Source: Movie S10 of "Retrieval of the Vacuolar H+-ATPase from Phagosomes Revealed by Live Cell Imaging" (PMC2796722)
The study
The authors use live confocal imaging of Dictyostelium discoideum (strain AX2-214) that have eaten yeast, to follow the proton pump V-ATPase on phagosome membranes, mainly late in the phagocytic pathway.

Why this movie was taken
It examines pH, V-ATPase and actin around a yeast-containing phagosome. Cells express VatM-GFP (green, a transmembrane V-ATPase subunit) and DdmCherry-LimEΔ (red, filamentous actin). They were mixed 5 h earlier with living, budded Saccharomyces cerevisiae labelled on the surface with FITC, which is dim at acidic pH and brighter near neutral pH. FITC and GFP both appear green and cannot be told apart by colour. Cells lie in buffer (pH 6.0) under a thin agarose layer, which can press on them and confine bulky phagosomes. Single panel, Perkin-Elmer spinning-disc-type Ultra View confocal system, 100x objective; frames on this system were taken every 0.5 or 1 s (which applies here is not stated). 214 frames; no clock or scale bar is evident in the supplied frames.

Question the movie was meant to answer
What do the yeast's green signal, the VatM-GFP-labelled membranes and the actin do over time, and what does this say about the pH around the yeast?

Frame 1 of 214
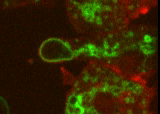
Dictyostelium amoebae engulf yeast by actin-driven phagocytosis, then deliver V-ATPase to the phagosome, where it pumps protons inward and acidifies the lumen. Later in the pathway, the pump is known to be retrieved, the lumen drifts back toward neutral, and indigestible remains are exocytosed. VatM-GFP reports where the pump sits, on endosomes and also abundantly on the contractile vacuole network; LimEΔ reports F-actin; and FITC on the yeast wall reports pH around the yeast. The test is whether pump loss, FITC brightening and actin assembly occur together, and in what order.

Here a yeast-sized body sits in a protrusion at the cell's edge, its outline drawn to a point toward the cell body, where pump-rich membranes run up to it. The rim is thin and continuous with a dark interior. It probably combines VatM-GFP on a tightly fitted phagosome membrane with quenched FITC, consistent with an acidic lumen, but one frame cannot separate the two signals. F-actin forms no strong coat around it, only a faint trace along the outer side, and is concentrated instead at cortical patches and cell borders. The bright clusters and the vacuole-like ring in the cell below are probably contractile vacuole and endosomal membranes.

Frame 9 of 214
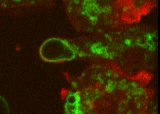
The phagosome holds steady while the pump-bearing membranes around it rearrange within seconds. The strand that ran up to the phagosome's pointed end in frame 1 loosens, and most of it gathers into a compact cluster deeper in the cell, leaving only small membranes near the tip. These are probably endosomes and contractile vacuole tubules moving along microtubules, so their departure need not mean that V-ATPase is being retrieved from the phagosome. Its rim remains continuous, with a thicker patch persisting on the cell-body side that could be docked vesicles or locally pump-rich membrane.

The rim shows no sustained brightening, so there is no sign yet that the pH around the yeast is rising. LimEΔ still marks only a thin trace at the outer edge, not a phagosome coat. Actin is assembling elsewhere: the cell above expands a broad F-actin-rich lobe, probably a pseudopod or ruffle, and the cell below gains a small cortical patch beside its vacuoles.

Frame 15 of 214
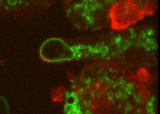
The amoeba sends pump-bearing membranes back toward the phagosome, so the dispersal noted at frame 9 was temporary and weakens any reading of it as V-ATPase retrieval. Small ring-shaped and tubular compartments spread out from the deeper cluster and extend through the cytoplasm until they rejoin the pointed end. The thick patch on the phagosome's shoulder slides to the same tip and merges with them, leaving a thin rim behind. That mobility favours docked vesicles over a fixed pump-rich domain. Microtubule motors are a likely driver, but whether these membranes fuse with the phagosome or merely crowd against it is unresolved.

The rim elsewhere shows no lasting rise or loss and the lumen remains dark, so neither neutralisation nor pump removal is evident. LimEΔ still marks only a patchy outer trace. Meanwhile, the neighbour above concentrates F-actin along the advancing border of its lobe, and the cell below pushes out an actin-rich protrusion, so actin assembly is active, just not on this phagosome.

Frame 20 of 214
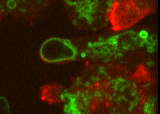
The amoeba's pump-bearing membranes let go of the phagosome again, a second cycle of contact and withdrawal, which supports transient docking over one-way V-ATPase retrieval. The bridge thins to a narrow neck at the pointed end, then parts, leaving a small vesicle in the gap while the rest draws into long, straight tubules deeper in the cell. Such straightness suggests membranes stretched along microtubules.

Some membrane stays behind. A small ring-shaped compartment settles on the phagosome's shoulder, and the end facing the cell body becomes blunter and partly double-contoured, probably from vesicles flattened against it, although a gap opening between FITC-labelled wall and VatM-GFP membrane would look similar. The remaining rim keeps its signal and the lumen stays dark, so there is still no sign of neutralisation, and LimEΔ remains a thin outer trace.

In the cell below, the round vacuole closes within a frame or two, consistent with contractile vacuole discharge, though it could have left focus, and the actin-rich protrusion beside it advances outward.

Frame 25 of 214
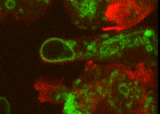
The amoeba's pump-bearing vesicles peel away from the end of the phagosome facing the cell body, while the phagosome itself stays unchanged. The double contour seen there at frame 20 resolves into a single thin rim as the vesicles gather into a small cluster on the shoulder, which then points back toward the cytoplasm. That favours vesicles pressed against the phagosome over a gap between FITC-labelled wall and VatM-GFP membrane. The loose vesicle rejoins the membranes behind it, a faint strand briefly reaches the tip again, and the deeper network stretches into long tubules, probably along microtubules.

The rim keeps its signal and the lumen stays dark, giving no evidence of neutralisation or pump loss, and LimEΔ forms no coat.

The neighbour above thickens its F-actin-rich front and extends a thin actin spike from its base within a few frames, probably a filopodium or a sheet seen edge-on. The cell below advances its ragged protrusion, while a ring-shaped vacuole appears deeper inside, possibly contractile vacuole refilling.

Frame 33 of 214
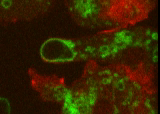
The amoeba delivers pump-bearing vesicles to the phagosome again, a third round of contact that further argues against one-way V-ATPase retrieval. A bright vesicle reaches the lower corner of the end facing the cell body by frame 28. A frame later its signal lies along that face, and a short strand then projects back into the cytoplasm. The vesicle may have flattened, partly fused or moved on, and these frames cannot say which. The shoulder cluster meanwhile compacts into a thick wedge against the membrane.

Deeper in the cell, the long tubules give way to round vesicles and a dense clump, probably through contraction or fragmentation of the network.

The rim keeps its signal and the lumen stays dark, so no pH rise is evident, and LimEΔ still forms no coat. The neighbour above loses F-actin from its dense front, and its spike fades, through disassembly or by leaving focus. The cell below reshapes its protrusion into actin-rich points as pump-bearing membranes spread behind it.

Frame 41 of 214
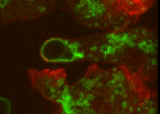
The amoeba keeps pump-bearing membranes on the phagosome but shifts them along the end facing the cell body. The shoulder wedge and lower-corner membranes form a nearly continuous cap by frame 36. The lower corner then thins to bare rim, and by frames 40-41 a bright, short projection has formed there, pointing into the cytoplasm. A gap still separates it from the deeper network, so it is probably a local cluster of docked vesicles. A tubule budding off to retrieve V-ATPase would look similar, but the rim shows no matching loss.

The lumen stays dark and the rim does not brighten, giving no sign of neutralisation. LimEΔ remains a thin trace at the outer pole, not a coat.

The actin spike of the neighbour above keeps fading and gives way to faint strands from frame 37 as the lobe rounds up and draws back. The cell below spreads its actin foci into a continuous band along its advancing edge.

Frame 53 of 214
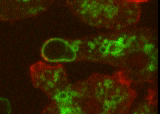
The amoeba releases the pump-rich projection seen at frame 41 without visibly depleting the phagosome. The projection rounds into a small bright vesicle by frame 43, remains at the lower corner, becomes two bodies by frame 47 and is gone from that corner by frame 49, leaving smooth rim. Docked vesicles letting go would explain this; a retrieval tubule pinching off could look the same, but a single departure with no rim loss is weak evidence for V-ATPase removal. The shoulder wedge loosens into a strand and a ring-shaped vesicle that stays pressed against the membrane through frame 53.

Deeper in the cell, membranes gather beside a persistent ring, and a second lumen opens there by frames 51-53, possibly contractile vacuole swelling.

The rim does not brighten and the lumen stays dark, so neutralisation is still not evident. LimEΔ remains a thin outer trace. The cell below advances its actin-rich lobe up to the phagosome-bearing protrusion, so actin at that contact may belong to the neighbour rather than to a phagosome coat.

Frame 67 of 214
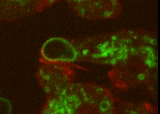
The amoeba runs another cycle of docking and release at the phagosome. Pump-bearing vesicles spread over the face toward the cell body by frame 58, gather at its lower corner by frame 62, then draw out into a short strand and leave. By frame 67 one bright vesicle lies free and only a small tip remains attached. The rim stays continuous, so repeated docking still fits better than bulk V-ATPase retrieval. A faint haze inside the rim could be FITC-labelled wall slightly separated from VatM-GFP membrane, but the lumen is otherwise dark and shows no clear pH rise.

F-actin now lines the phagosome's underside, but it builds up as the neighbour below presses its lobe there and sends a thin spike along the contact from frame 62. It is therefore probably the neighbour's cortex, not a phagosome coat. Near the nucleus, the host's actin-rich border rounds into a lobe, and a ring-shaped vesicle moves into it.

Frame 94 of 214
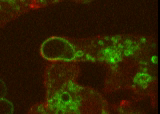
The phagosome keeps its pumps while F-actin around it becomes harder to blame on the neighbour. The cell below loses its spike by frame 71 and most of its cortical F-actin by frame 94, yet LimEΔ still follows the phagosome's outer pole and underside and now reaches patchily over its top. This weakens my frame 67 reading: at least some of this actin probably belongs to the host, either as cortex stretched over the bulky yeast or as the start of a phagosome coat. It remains thin and incomplete.

Pump-bearing vesicles redock at the end facing the cell body by frame 71 and remain there in changing shapes, ending as a ring-shaped vesicle with smaller membranes trailing toward the network. The rim shows no matching depletion. Faint haze persists inside that end, but without clear brightening, so neutralisation is still not evident.

The host's actin-rich lobe disassembles from about frame 81, and pump-rich membranes move into that region. The cell below holds a round vacuole from frame 81, possibly contractile vacuole filling.

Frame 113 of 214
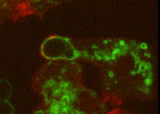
F-actin now builds up on the side of the phagosome facing open buffer, where no neighbour touches it. LimEΔ persists at the outer pole and strengthens into a bright patch on the adjoining top by frames 110-113, while the underside signal weakens even though the cell below still presses there. This supports host actin, either stretched cortex or the patchy start of a coat; coverage is still partial, and the rim beneath it keeps its signal. Actin is therefore rising locally without detectable pump loss or neutralisation; the faint haze inside the end facing the cell body does not clearly grow.

A pump-bearing ring stays docked at that end, shifts to the shoulder around frame 97, returns to the lower corner, and by frame 113 becomes a solid wedge with membranes trailing inward, perhaps collapsed or flattened.

Around the host nucleus, a ring-shaped compartment collapses by frame 107 and a branched network forms, probably contractile vacuole remodelling. The cell below loses its round vacuole abruptly between frames 102 and 103, and a smaller vacuole beside it lasts until frame 110 before vanishing by 111-112. Two abrupt, separate closures fit discharge of contractile vacuole bladders better than drift out of focus.

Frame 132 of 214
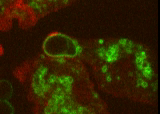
The phagosome still carries its pumps, while the host's F-actin contracts to one small patch instead of spreading into a coat. LimEΔ stays bright on the top facing open buffer but fades at the outer pole from about frame 123, so local cortical turnover remains as plausible as coat assembly.

Inside the end facing the cell body, the earlier haze sharpens into a faint line by frames 129-132, set apart from the rim. This is probably yeast wall seen separately from the phagosome membrane. If so, the rim there is mostly VatM-GFP and the dim wall fits quenched FITC in an acidic lumen, although focus could also dim it. The apparently free yeast nearby also has a faint outline.

The docked wedge reopens into a ring-shaped vesicle by frame 123, weakening the idea that it collapsed permanently. A tubule lies behind it until frame 129, then disappears as the network gathers into vesicle clusters on either side of the nucleus. The neighbour above extends paired actin-rich lobes around a notch, possibly an endocytic cup.

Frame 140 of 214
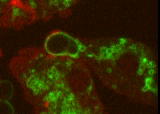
The host sends another pump-bearing vesicle to the phagosome, extending the docking cycles without clear V-ATPase retrieval. The bright vesicle free in the cytoplasm at frame 132 travels toward the docked ring by frames 135-137 and is no longer separate by frame 139, when several small rings crowd the end facing the cell body. It may have joined them or left focus. By frame 140 a short, elongated membrane nearly bridges the gap to the network. The phagosome end tapers, perhaps because the neighbour's advancing lobe presses on its underside.

The rim stays continuous, and the faint line inside softens into haze without brightening, so there is still no sign of neutralisation. LimEΔ remains a cap on the buffer-facing top, not a coat.

At the host's far side, a round vacuole present at frame 135 gives way to a compact, bright membrane cluster by frame 139, consistent with contractile vacuole discharge. The notch in the neighbour above closes by frame 140, through cup closure or simply lobe reshaping.

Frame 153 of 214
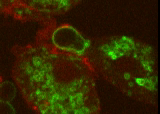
The host pulls its pump-bearing network away from the phagosome, another docking cycle ending in withdrawal. Membranes stretch toward the tapered end and nearly bridge the gap by frames 142-144. They then draw back into a dense clump beside the nucleus, leaving clear cytoplasm by frame 153. The docked rings shrink to one small knob on the shoulder and a thickening at the lower corner, through departure or partial fusion.

The rim keeps the brightness it has had throughout, within about a tenth, so neither V-ATPase loss nor FITC brightening has begun. A faint dim outline persists inside the tapered end, probably yeast wall in a still acidic lumen.

LimEΔ remains a small cap on the buffer-facing top. New F-actin elsewhere probably belongs to neighbours: the cell above extends a thin lamella down to the phagosome's outer pole from about frame 145, while the cell below withdraws its broad lobe and assembles a cortical band along its border with the host. The phagosome shifts by almost one mother-yeast radius between frames 140 and 153 while the cell below presses against it, so the neighbours may be deforming or displacing it, though the host could also be moving it.

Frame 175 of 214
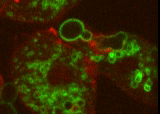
The phagosome opens suddenly while its membrane still carries pumps. The rim is steady through frame 159; the membrane facing the cell body begins to part from the mother yeast at frame 160, and by frame 161 the walls of both mother and bud have brightened together, with the bud still inside the compartment. The bud wall, clear of any VatM-GFP membrane, roughly doubles, so FITC must account for the gain. A step completed within two frames fits the lumen opening to pH 6 buffer, or a sudden proton leak, better than gradual neutralisation after V-ATPase retrieval. The opening itself is not seen.

The compartment keeps swelling around the bud until about frame 165, then rounds up beyond it by 167-171 with VatM-GFP and docked vesicles still on it. Meanwhile the mother's outline dims again by about a third, first at the outer pole and later near the neck, as the LimEΔ cap slides the same way. Host cortex and the pump-bearing membrane under it are probably peeling off a wall that stays near-neutral, exposing the mother by about frame 172. The bud is still capped by membrane that gains LimEΔ from frame 171. From frames 172-175 the empty compartment buckles and gains F-actin near the exit and along its underside, so this actin follows opening and may help collapse or recover the membrane.

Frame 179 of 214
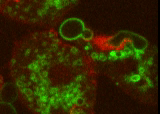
The host assembles F-actin over the emptied compartment, starting at the exit and spreading inward while VatM-GFP is still on the membrane. LimEΔ builds into a dense mass between the bud and the compartment, then advances along the underside and around its inner corner by frames 177-179. There the membrane folds inward, while the actin-poor far end swells deeper into the host. Actin assembly or contraction probably squeezes the lumen, although pressure from the crowded vesicles could contribute to the fold. Because fluid appears to shift inward, the exit has probably narrowed or resealed, making this a vacuole separate from the yeast, though an opening outside this optical plane cannot be excluded.

Pump-bearing vesicles remain packed beneath the actin layer, and the free rim shows no clear V-ATPase loss. The exposed mother keeps its bright FITC wall, consistent with pH 6 buffer. The bud is not yet free: the membrane hugging it carries its own F-actin, which peaks around frame 177 and is already falling at 179. The order here is therefore brightening, peeling of the host from the mother, then extensive actin assembly on both remaining membranes, with pump removal still not evident.

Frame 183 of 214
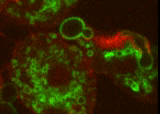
The host squeezes the emptied phagosome from the exit inward, and F-actin advances with the collapse. LimEΔ spreads over the exit-side pocket, whose lumen shrinks through frames 180-182 and is no longer visible at frame 183. Meanwhile the far end lengthens and swells into a round, actin-free bulb deeper in the cell. LimEΔ also appears on the outer flank from frame 181 and strengthens there, so by frame 183 actin lies on both sides of the narrow neck leading to the bulb. Fluid displaced inward rather than out strengthens the case that the exit has closed. Actin polymerisation may push the membrane in, perhaps with myosin contraction, though myosin is not labelled.

The bulb keeps a continuous VatM-GFP rim, and pump-bearing vesicles stay lined up under the actin. VatM-GFP is harder to follow where LimEΔ overlaps the collapsing membrane, so local pump retrieval there cannot be excluded. The mother's FITC stays bright, consistent with stable exposure to buffer, while the membrane still capping the bud continues to lose F-actin.

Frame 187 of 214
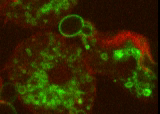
The host's F-actin moves deeper along the emptied phagosome like a travelling coat, and the bulb that was actin-free at frame 183 is now overtaken. Its round contour turns angular by frame 184. LimEΔ then runs down both flanks, reaching the inner wall by frames 186-187, where only a tapered pocket remains near the image edge. Meanwhile LimEΔ thins at the exit, where it first appeared, so actin probably disassembles behind as it assembles ahead.

The bulb's distinct VatM-GFP rim gives way to a fainter outline mixed with LimEΔ. This is the first hint of pump loss under actin, but membrane folding, overlap or a focus shift could explain it. Pump-bearing vesicles remain packed under the coat, their exit end compacting into a bright clump.

The mother yeast keeps its bright FITC wall. The membrane on the bud loosens: from frame 185 a thin sheet carrying VatM-GFP and faint LimEΔ lifts off and arches over it. Since membrane with F-actin has lain on this side of the bud since frame 171, the sheet is probably the host's own retreating surface with phagosome membrane in it, rather than a new cell probing the yeast, though its connection to the host is not traced.

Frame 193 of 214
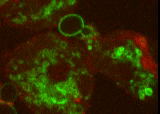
The host finishes collapsing the emptied phagosome within the plane of view. F-actin closes in from both flanks: the tapered pocket of frame 187 still has a lumen and a faint VatM-GFP outline at frame 190, shrinks by 191, and is a solid LimEΔ mass by 192-193. Behind it, LimEΔ fades over the former exit to a weak cortical level, supporting a coat that disassembles at the rear as it builds ahead.

As the pocket disappears, so does its distinct pump-bearing rim. The pumps could be retrieved or the membrane folded below resolution, and a slight focus shift could also hide it. A faint small ring within the actin from frame 191 may be a residual membrane compartment. Pump-bearing vesicles stay just beneath the coat without obviously entering it, and their dense clump loosens into separate rings.

The mother yeast's FITC wall stays bright, showing no return to acidity. Around the bud, the loosened membrane thickens into a fuzzy VatM-GFP-rich collar with patchy LimEΔ, strongest on the side toward the host by frames 190-193. That fits pump-bearing phagosome membrane left on the cell surface, so loss from the compartment need not be the only route the pumps take.

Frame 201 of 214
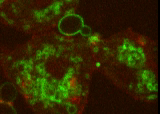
The host dismantles the actin coat once the emptied phagosome has collapsed. LimEΔ fades first from the deeper part of the mass, which is dim by frames 198-200, leaving a small patch near the former exit by 201. A faint ring persists inside that patch, probably a residual compartment or a later fragment. No large pump-bearing rim reappears as the actin clears, so LimEΔ overlap alone no longer explains its loss. The pumps may have been retrieved or the membrane broken into small vesicles. In other work, WASH drives V-ATPase removal from phagosomes before exocytosis [PMC5900056], but that is not resolved here. The neighbouring vesicles pack into a round cluster of rings, which could include recovered membrane.

The bud is finally released: between frames 194 and 200 the collar around it contracts toward the host into a compact VatM-GFP clump with some LimEΔ, exposing a thin, clean FITC wall. The bud's outline dims by about a quarter as this membrane leaves, while the mother's hardly changes. The clump is probably V-ATPase-rich membrane gathered at the host surface for retrieval, though uptake is not seen. The cell below, which already holds a small F-actin focus by frame 190, assembles more among its vesicles from about frame 198.

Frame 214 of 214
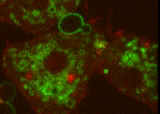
The host has finished clearing actin from the collapsed phagosome. The LimEΔ patch near the former exit fades to about cortical level by frame 207, and the small spots at that edge by frame 214 are probably new cortical assembly. No large pump-bearing rim returns. The nearby VatM-GFP rings loosen and repack, so recovered pumps could be among them, but retrieval is inferred rather than seen. The VatM-GFP clump that drew off the bud also persists with LimEΔ, so pump-rich membrane there has not been visibly recycled.

The yeast stays outside with a nearly steady FITC wall, as expected in pH 6 buffer. Thin actin strands cross the space beside the bud from about frame 205, probably filopodia or thin sheets, but none engulfs it. The cell below condenses its diffuse F-actin into two compact foci, one lasting beside the nucleus; their targets are unclear.

Overall, VatM-GFP remained on the phagosome when FITC brightened in a single step. The host then peeled from the mother, an emptied pump-bearing compartment rounded off behind the bud, and extensive actin and loss of its rim followed. The bud came free last. Neutralisation therefore best fits the lumen opening to buffer, perhaps forced by compression under agarose, without prior bulk pump removal.

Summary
Dictyostelium acidifies phagosomes with V-ATPase and normally retrieves the pump before expelling indigestible remains. Here the host held a budded yeast in a tight VatM-GFP-bearing phagosome whose rim stayed steady through frame 159. Pump-bearing vesicles repeatedly docked at its inner end and withdrew, without depleting the rim. LimEΔ formed only a thin trace, then a small cap on the buffer-facing side (from about frame 110). At frames 160-161 the yeast's FITC jumped, mother and bud together, with the bud still enclosed. The compartment swelled until about 165 and rounded off beyond the bud by 167-171, keeping VatM-GFP, while host membrane and cortex peeled from the mother (161-172). The bud stayed capped by membrane that gained F-actin (171-183), became a VatM-GFP-rich collar (188-193) and drew off as a clump, freeing the bud by about 200.

F-actin assembled on the emptied compartment at the exit (172-179), moved inward as it folded, and pushed the remaining lumen deeper before it closed (179-193). Its pump-bearing rim faded under actin from about 187 and did not return after actin cleared (198-207). If the stated intervals apply, the movie lasted roughly 2-4 minutes.

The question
The movie answers most of it. The yeast went from acid toward buffer pH in one or two frames. The bud wall, separate from VatM-GFP membrane, brightened in the same step, so FITC accounts for the gain. The mother's later dimming by about a third, from outer pole to neck, fits pump-bearing membrane peeling off rather than re-acidification. VatM-GFP was present before, during and after the jump (to about 183), so bulk pump removal did not precede neutralisation. Extensive actin followed, and loss of the compartment's rim came last. A companion movie (S11) shows the same order: its yeast brightens within one frame while still held by the cell, then a pump-bearing vacuole separates and gains actin. Still unresolved are where the lumen opened, whether a proton leak came first, the earlier pH value (FITC and GFP overlap on the tight rim), and whether the compartment's pumps were retrieved or its membrane fragmented.

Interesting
1. Actin assembled on the empty compartment and travelled inward, with apparent disassembly behind it (172-193). Actin coats compress fused secretory vesicles elsewhere [PMC4359923], but those push cargo out through an open pore, whereas fluid here moved inward, as if the exit had closed. The sequence is clear; the force source is a guess. Imaging myosin II, Arp2/3 and WASH, with inhibitors or WASH-null cells, would test it.

2. Pump-rich membrane seems to be split: part stays on the internal compartment, and part ends as a clump at the surface where the bud left (188-214). A similar VatM-GFP surface patch forms in a companion movie (S9). That this is exposed phagosome membrane awaiting retrieval is likely but not shown; a plasma-membrane dye would test it.

3. Pump-bearing vesicles docked and left repeatedly (frames 1-153). They could be delivering pumps, sampling the membrane or merely crowding it. The cycles are well supported; fusion is unproven. Photoactivatable VatM on the vesicles would reveal transfer, and nocodazole would test for microtubule dependence.

4. Nearby, apparently free yeast stayed dim (113, 179, 214) beside the bright expelled mother, yet the released bud, in the same buffer, was also about 40% dimmer than its mother. Uneven labelling of newer wall or focus therefore seems more likely than acidity. It matters because FITC brightness is the pH readout here. Ratiometric labelling with a pH-insensitive dye, plus z-stacks, would decide.

